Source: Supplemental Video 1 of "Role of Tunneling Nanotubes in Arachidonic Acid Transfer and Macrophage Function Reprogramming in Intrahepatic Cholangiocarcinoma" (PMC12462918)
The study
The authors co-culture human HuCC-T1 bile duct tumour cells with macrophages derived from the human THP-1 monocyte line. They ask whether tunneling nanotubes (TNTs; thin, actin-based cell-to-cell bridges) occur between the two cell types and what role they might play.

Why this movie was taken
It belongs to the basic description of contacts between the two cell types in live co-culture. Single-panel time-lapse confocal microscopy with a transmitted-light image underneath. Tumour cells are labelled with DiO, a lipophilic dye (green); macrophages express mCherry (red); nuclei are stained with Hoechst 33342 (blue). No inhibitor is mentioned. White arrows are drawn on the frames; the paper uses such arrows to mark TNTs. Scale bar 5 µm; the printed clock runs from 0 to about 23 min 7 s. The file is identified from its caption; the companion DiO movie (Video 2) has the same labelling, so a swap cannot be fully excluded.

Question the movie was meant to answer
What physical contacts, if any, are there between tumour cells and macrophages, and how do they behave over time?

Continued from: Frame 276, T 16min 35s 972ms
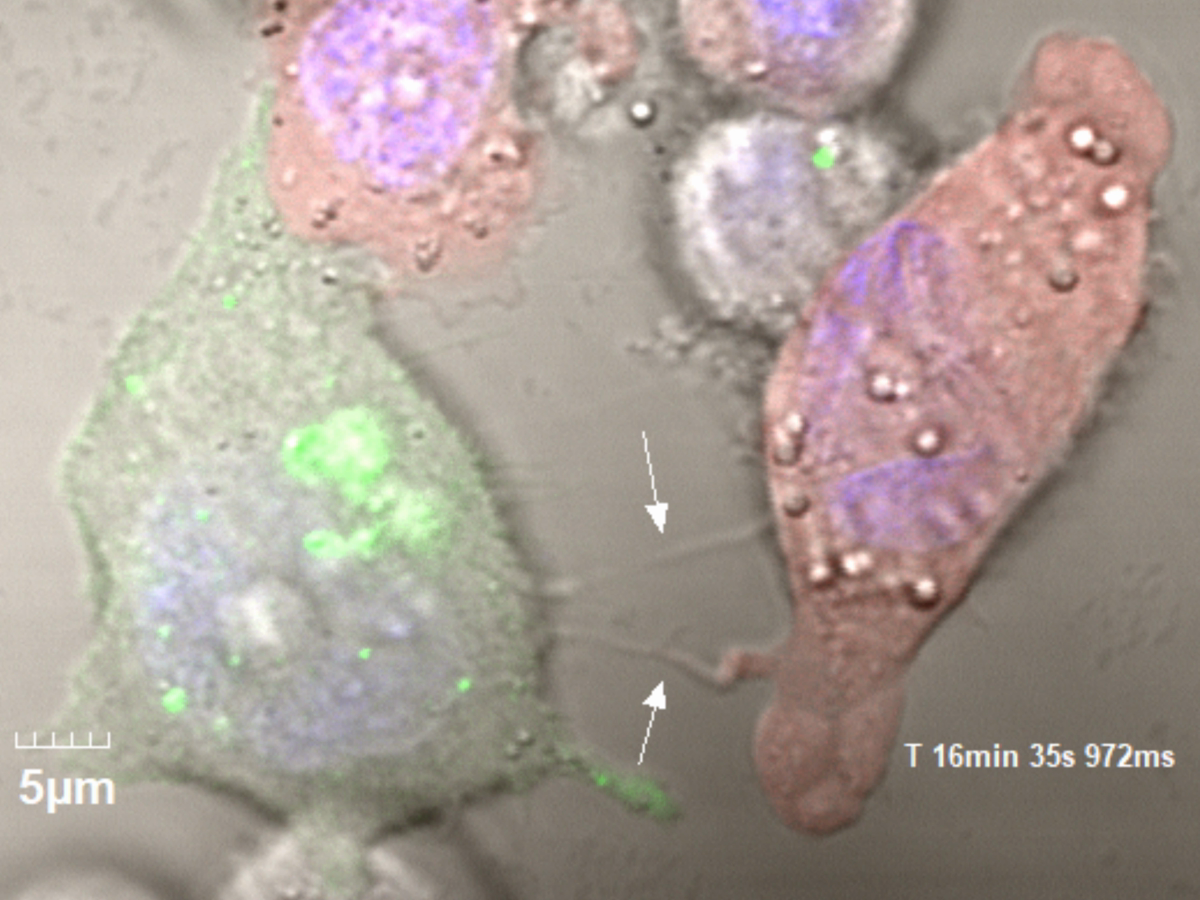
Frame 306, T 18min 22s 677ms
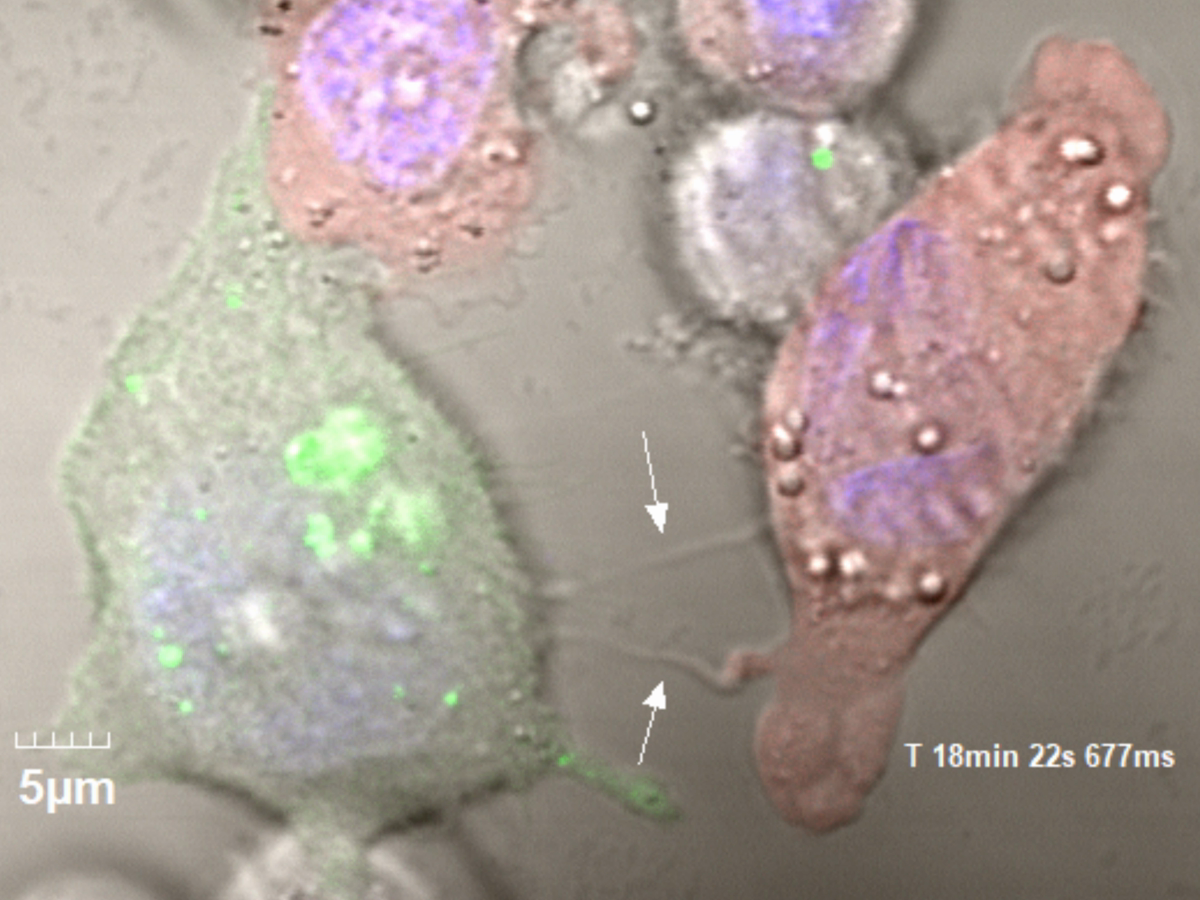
The tumour cell loosens its DiO-positive compartments again while both bridges hold across an unchanged gap and the macrophage's mCherry-containing root stays hooked. The lumpy band beside the nucleus opens progressively over the three 36 s steps into separate bodies, and the large juxtanuclear body becomes more compact and distinct from them. This return to separate bodies favours reversible tethering over complete fusion, though focal changes may contribute.

On the far side of the nucleus, a large DiO spot appears to shift about 2 µm away from the cell base, mainly in the first step, then changes little, consistent with a short transport run. A bright spot now lies at the base of the free-ending spike, about 2 µm inward from an earlier one, so retrieval from the spike may continue.

The macrophage's paired upper droplets come to lie side by side only in the last step, while a droplet at the bridge-facing margin shifts about 1 µm toward its neighbours. No DiO spot is visible in either bridge.

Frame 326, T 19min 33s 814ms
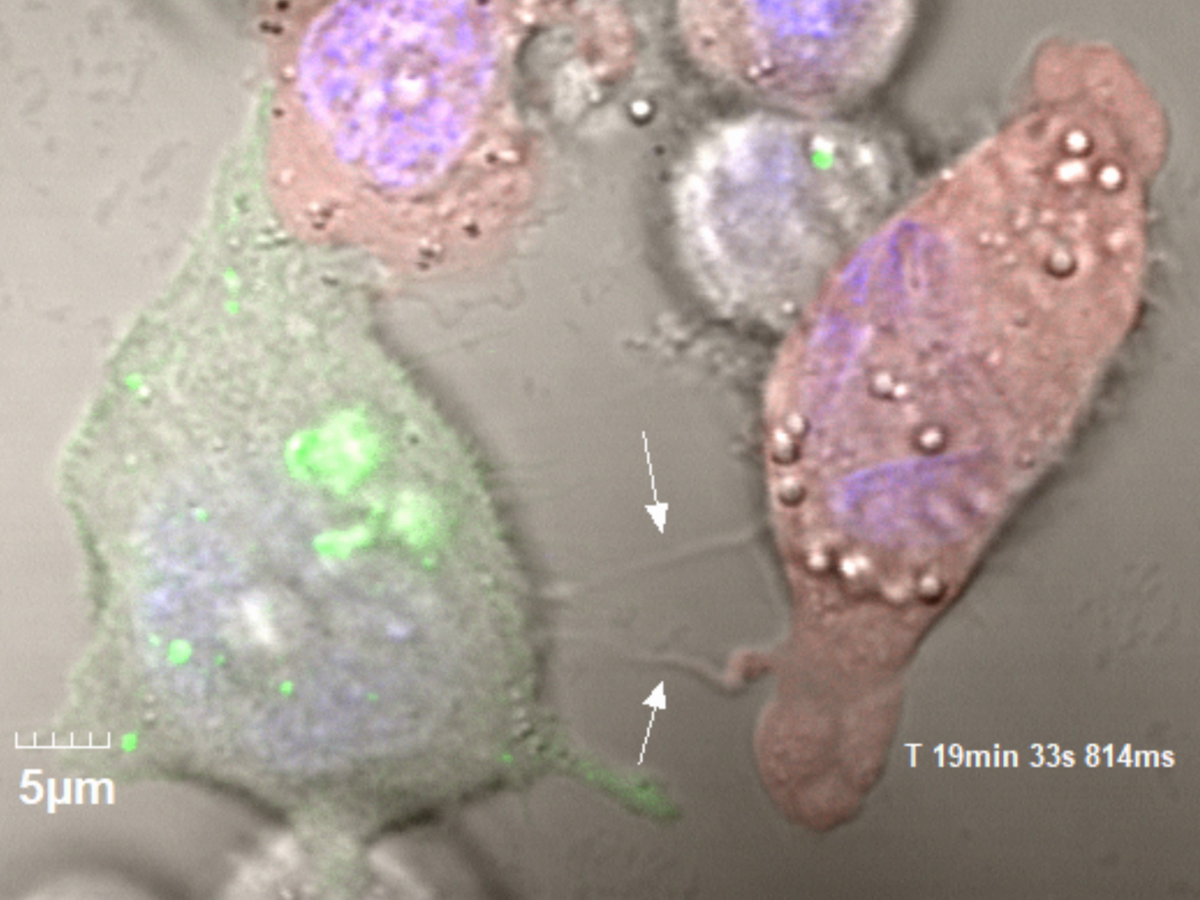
The tumour cell probably continues to retrieve membrane from its free-ending spike. A DiO-positive spot at the spike base appears to move about 1.5 µm inward in each 36 s step while becoming smaller, a steadier run that strengthens the earlier suggestion of retrieval. On the opposite side, a spot beside the nucleus appears to move outward toward the cell's far corner, about 1 µm in the first step and 2.5–3 µm in the second, so outward transport is running at the same time. The loose bodies beside the nucleus draw together again, and by the second step form a short band against their neighbour. The large juxtanuclear body stays distinct, consistent with more reversible endolysosomal tethering.

Both bridges still seem to hold across an unchanged gap, and the macrophage's mCherry-containing root remains hooked. The lower thread's tumour-side stretch fades in the second step, as it has before, so tilt is likelier than detachment.

The macrophage's upper droplet pair gives way to a triangle with a third droplet, mainly in the second step. No DiO spot is visible in either bridge.

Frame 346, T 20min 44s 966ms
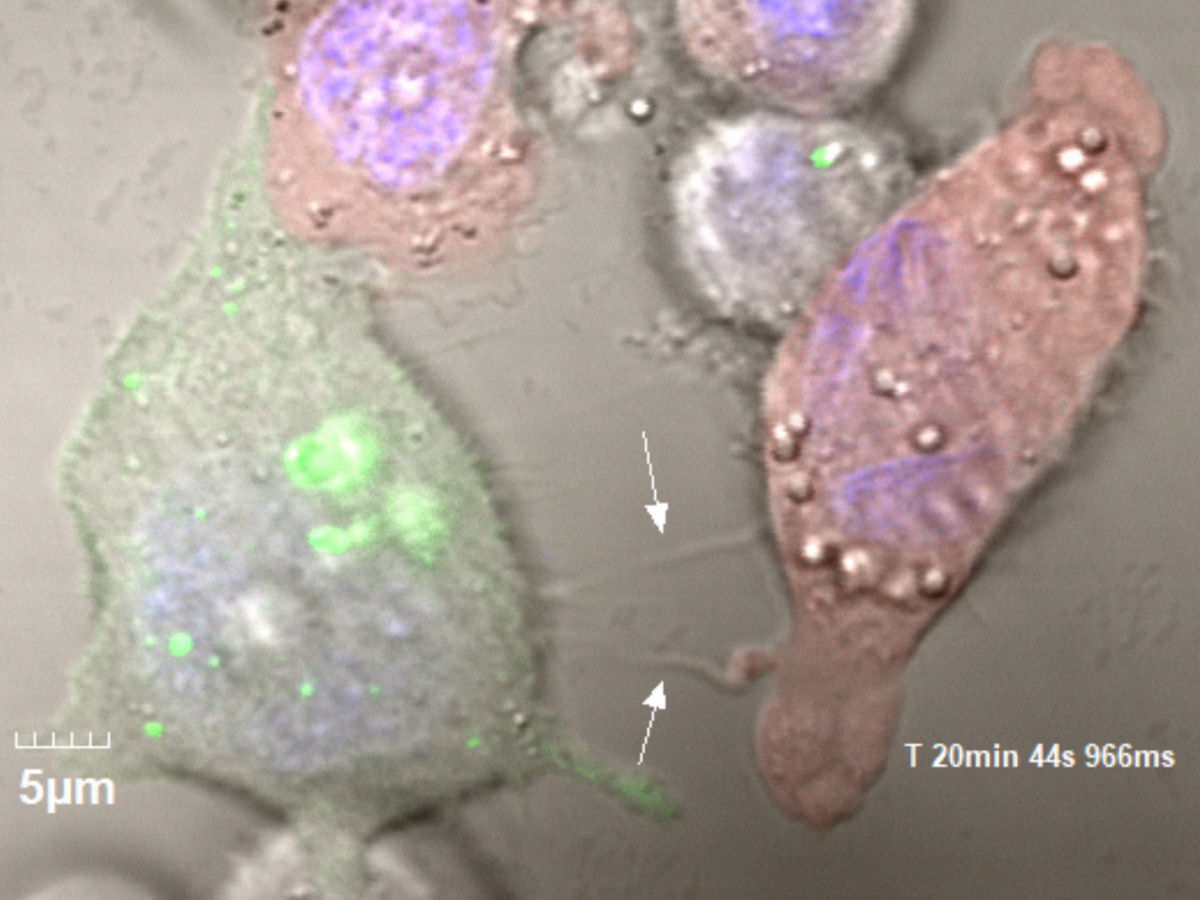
The tumour cell probably keeps retrieving material from its free-ending spike, but the run slows. The DiO-positive spot at the spike base appears to move about 1.5 µm farther inward in the first 36 s step, then barely advances, as expected for stop-and-go transport. The spot that ran out toward the far corner reverses and moves about 1.5 µm back, mostly in the first step, so its outward run was not a lasting delivery; such reversals fit cargo pulled by opposing motors. The short band beside the nucleus persists, and the large juxtanuclear body looks more ring-like, consistent with dye in a vesicle's limiting membrane.

In the arm touching the second macrophage, more small spots appear, by renewed supply or focal entry; none is seen crossing.

The upper bridge still spans the unchanged gap and is clearer than before along most of its length. The lower one can be followed only partway from the macrophage's hooked, mCherry-containing root, so its hold on the tumour cell is no longer certain. The macrophage's upper droplets rearrange mainly in the second step. In the rounded cell, a refractile vesicle shifts beside the DiO-positive body, perhaps docking again. No DiO spot is visible in either bridge.

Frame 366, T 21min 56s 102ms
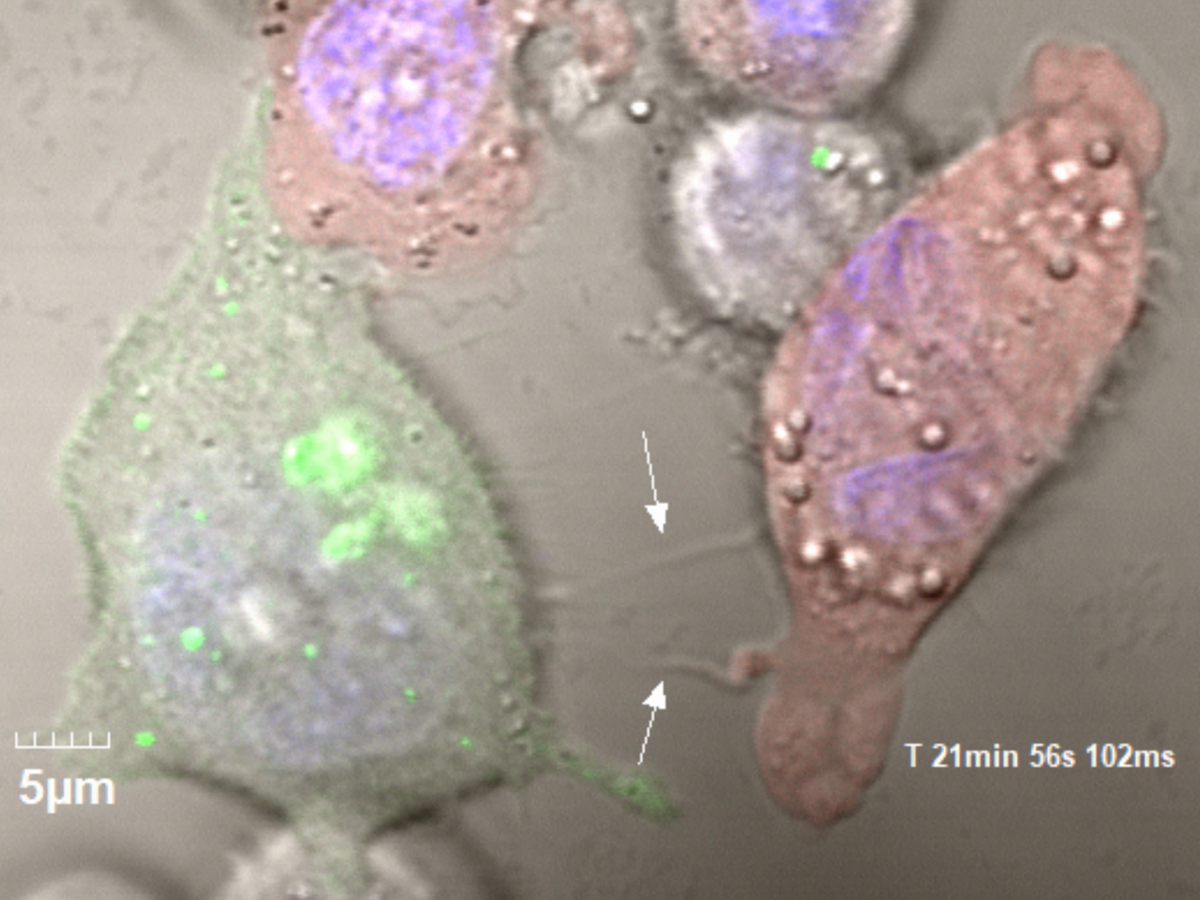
The tumour cell's movement of material back from the free-ending spike has probably paused, because the DiO-positive spot there now moves only about 0.5 µm. Transport becomes clearer at the opposite end: in the second 36 s step, a spot near the far margin appears to shift about 2 µm toward the nucleus, and another appears about 3 µm inward of the row in the arm touching the second macrophage. If it came from that row, some of the material is returning rather than being passed on, although focal entry remains possible. Beside the nucleus, the short band first thickens, then gives way to a compact body against its neighbour, fitting reversible endolysosomal clustering.

In the macrophage, one upper droplet moves about 2 µm along the edge over both steps, away from its partners. In the rounded cell, the refractile vesicle stays against the DiO-positive body, a longer association than before.

The upper bridge still spans the unchanged gap. The lower one stays visible only on the macrophage's side, beyond the hooked mCherry-containing root, so its attachment to the tumour cell cannot be confirmed. No DiO spot is visible in either bridge.

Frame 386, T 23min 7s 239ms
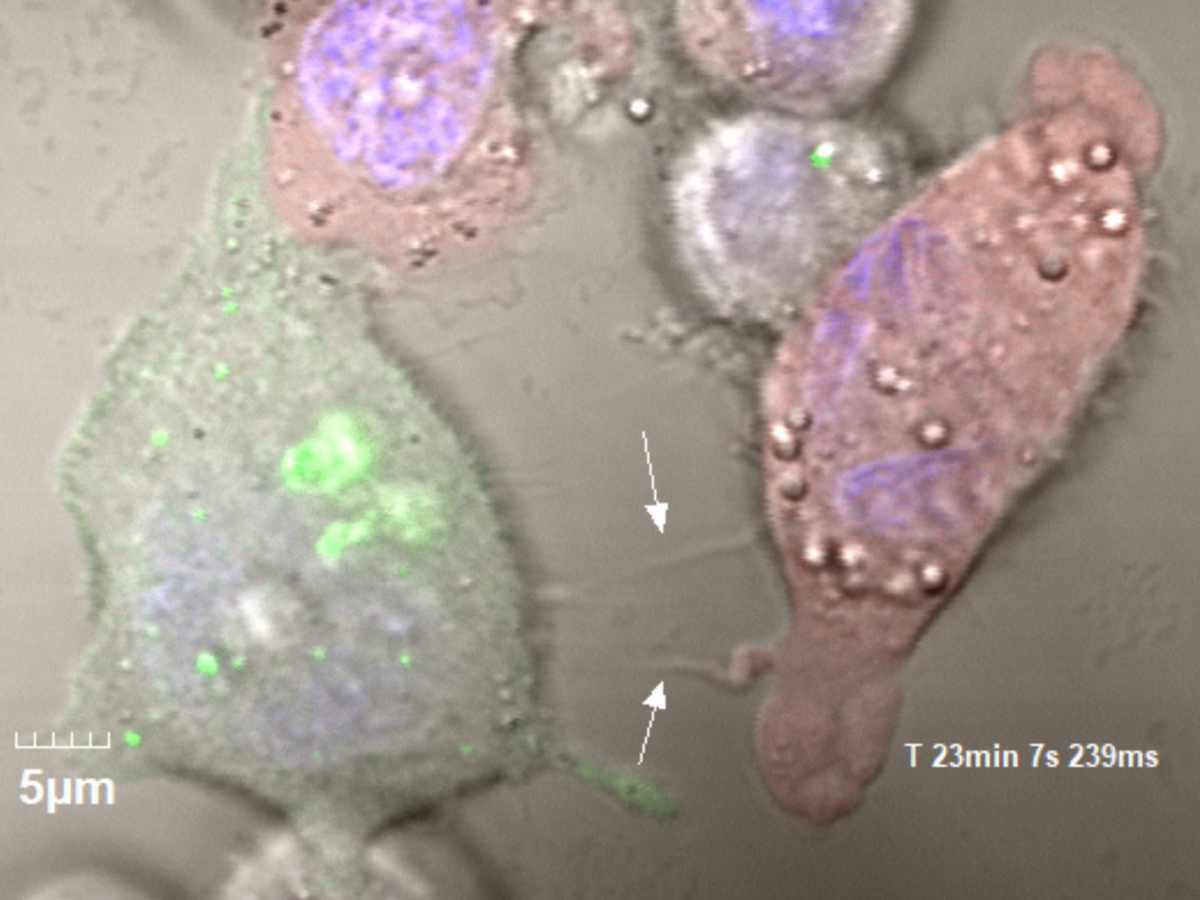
The tumour cell and macrophage end the recording across a gap still close to 12 µm. The upper bridge has lasted the full 23 minutes. The lower one is less certain: its tumour-side stretch is too faint to see, and the visible part has drifted about 0.5 µm from its path at 18 min, as either a slacker thread or one that has come loose would do. The macrophage's mCherry-containing root, which reached about 4 µm out between 4 and 8 min, is now a compact hook of about 1.6 µm. The macrophage has therefore pulled most of that cytoplasm back, or advanced over it, while the thin thread beyond persisted.

In the tumour cell, DiO cargo makes only short runs. Over the far side of the nucleus, the large spot shifts about 1.5 µm toward the cell base over both 36 s steps, while a spot on the bridge-facing side moves nearly 2 µm the other way. The retrieval spot from the spike remains paused, and the body inward of the arm does not continue inward. Beside the nucleus, the compact body elongates toward its neighbour again.

In the rounded cell, the refractile vesicle overlaps the DiO-positive body in the last step, perhaps docking. No DiO spot was seen inside either bridge at any point, so contact is supported, while open continuity and transfer remain undemonstrated.

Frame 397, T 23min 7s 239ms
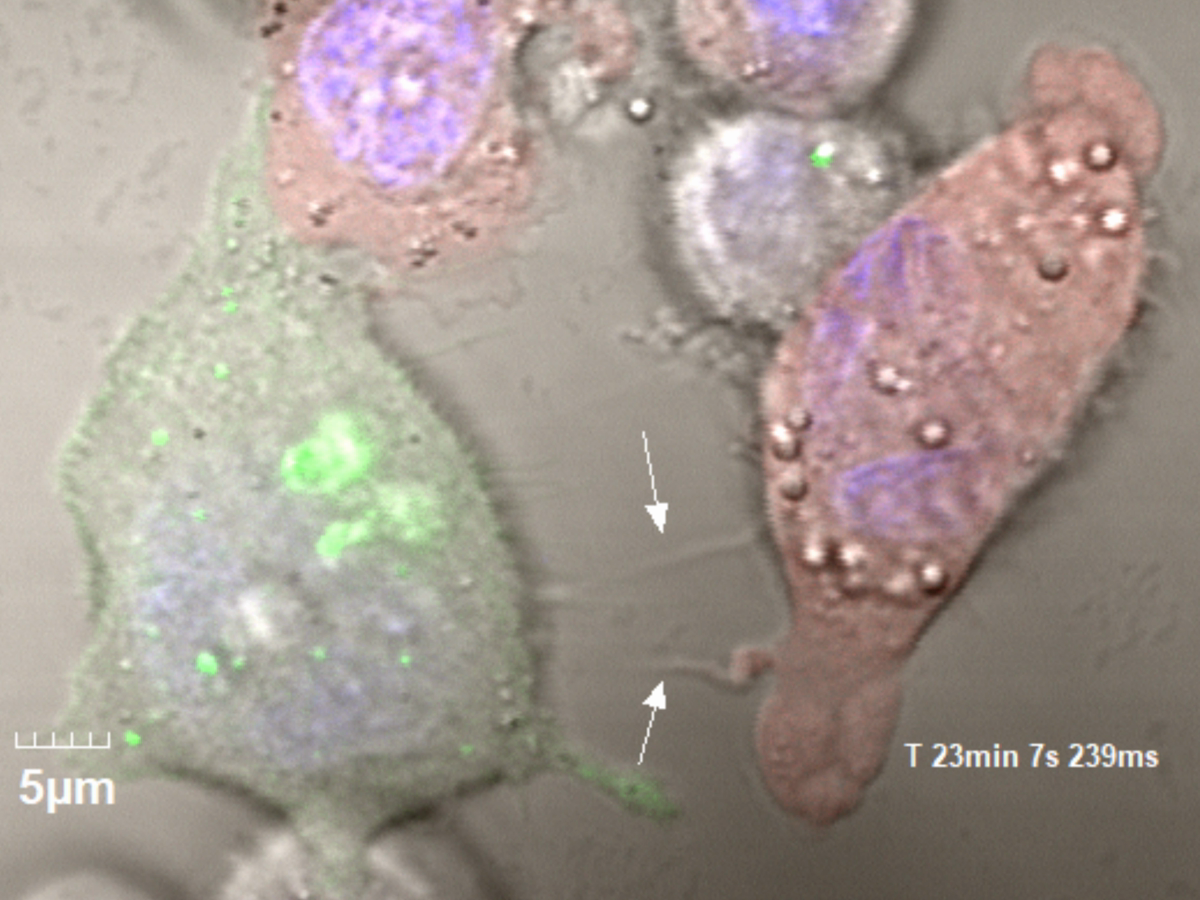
The tumour cell and macrophage show no new behaviour here, because the clock stays at 23 min 7 s and the movie is holding its last recorded image. The stillness of the DiO-positive bodies, droplets and threads therefore does not mean that transport has stopped or that the bridges have become more stable.

The final state stands as described: the macrophage's hooked, mCherry-containing root still extends a thin thread into the gap, but the thread cannot be followed to the tumour cell. The upper link can be traced from the macrophage most of the way across, becoming faint just short of the projection on the tumour cell margin. The movie thus supports long-lived, flexible contacts, possibly TNTs. Showing that they are actin-based, open-ended or cargo-carrying would need an actin label, optical sections through the gap and a cargo followed from one cell into the other.

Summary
A spread HuCC-T1 tumour cell and a THP-1-derived macrophage begin already linked across about 12 µm by two thin threads, with shorter fine strands fanning from the tumour cell between them, so the movie shows maintenance rather than formation. Over 23 min the gap changes by only about half a micrometre. The tumour cell's margin draws back by roughly 0.5–0.9 µm, mostly in the first 7 min, while the macrophage's near edge advances by about 0.5–1 µm. The lower thread has a macrophage root containing mCherry. It kinks by 2–3 min, straightens into a 4 µm cone at 4–8 min, then compacts and hooks from about 9 min onward as the gap beside it narrows by about 0.6 µm. The slack may therefore come from cell movement as much as from remodelling at the root. The upper thread fades midway, returns along the same path, most likely through focus, and is traceable almost throughout after 15 min.

The tumour cell's DiO-positive bodies, probably endosomes and lysosomes, make short stop-and-go runs in both directions and repeatedly cluster and separate beside the nucleus, notably from 14 to 20 min. Its free-ending spike loses more than half of its DiO signal, against about a quarter in the cell body, as spots at its base move inward (8–12 and 17–21 min), probably retrieving membrane. No DiO spot is seen in either thread or newly in either mCherry-positive macrophage beside the gap.

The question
Partly answered. Tumour cell and macrophage are joined by two long-lived, TNT-like threads (clearest at 1 and 18 min), and a second macrophage lies directly against the tumour cell throughout. The threads bend and slacken without visible recoil (compare 5 min 55 s with 18 min 22 s). From about 20 min the lower thread cannot be followed to the tumour cell, so its final attachment is unconfirmed. The movie does not show how the threads formed, whether they contain actin, whether they are open-ended, or whether they carry cargo. In the companion DiO movie (Supplemental Video 2) the connecting thread itself is filled with DiO and bears bright swellings, so the threads here differ at least in visible content. Small or dim cargo could still be missed, so the lack of visible DiO does not exclude transfer.

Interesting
1. The macrophage's mCherry withdraws from the lower thread: allowing for overall dimming by about half, the bright root reaches about 4 µm out at 4–8 min, 2.7 µm at 14 min and 1.6 µm at 23 min. The advancing macrophage edge accounts for up to about 1 µm of this; cytoplasm may retract while a thinner thread remains. Fairly sure of the shortening, unsure of the cause. Image LifeAct with a membrane marker in z-stacks.

2. The macrophage shortens progressively by about 2.6 µm of 47 µm, from both ends, and its far end divides into lobes from about 15 min, perhaps by actomyosin contraction or light stress. Its near edge meanwhile moves toward the tumour cell, which would help slacken the lower thread. Fairly sure of the shortening, unsure of the cause. Vary light dose and inhibit ROCK or myosin II.

3. A rounded cell with no obvious mCherry holds one DiO-positive body from the first frame, which refractile vesicles repeatedly approach. It could be material acquired earlier, debris, or the cell's own label. Origin unknown. Identify the cell with lineage markers, image from first contact, and compare with conditioned-medium and transwell controls.

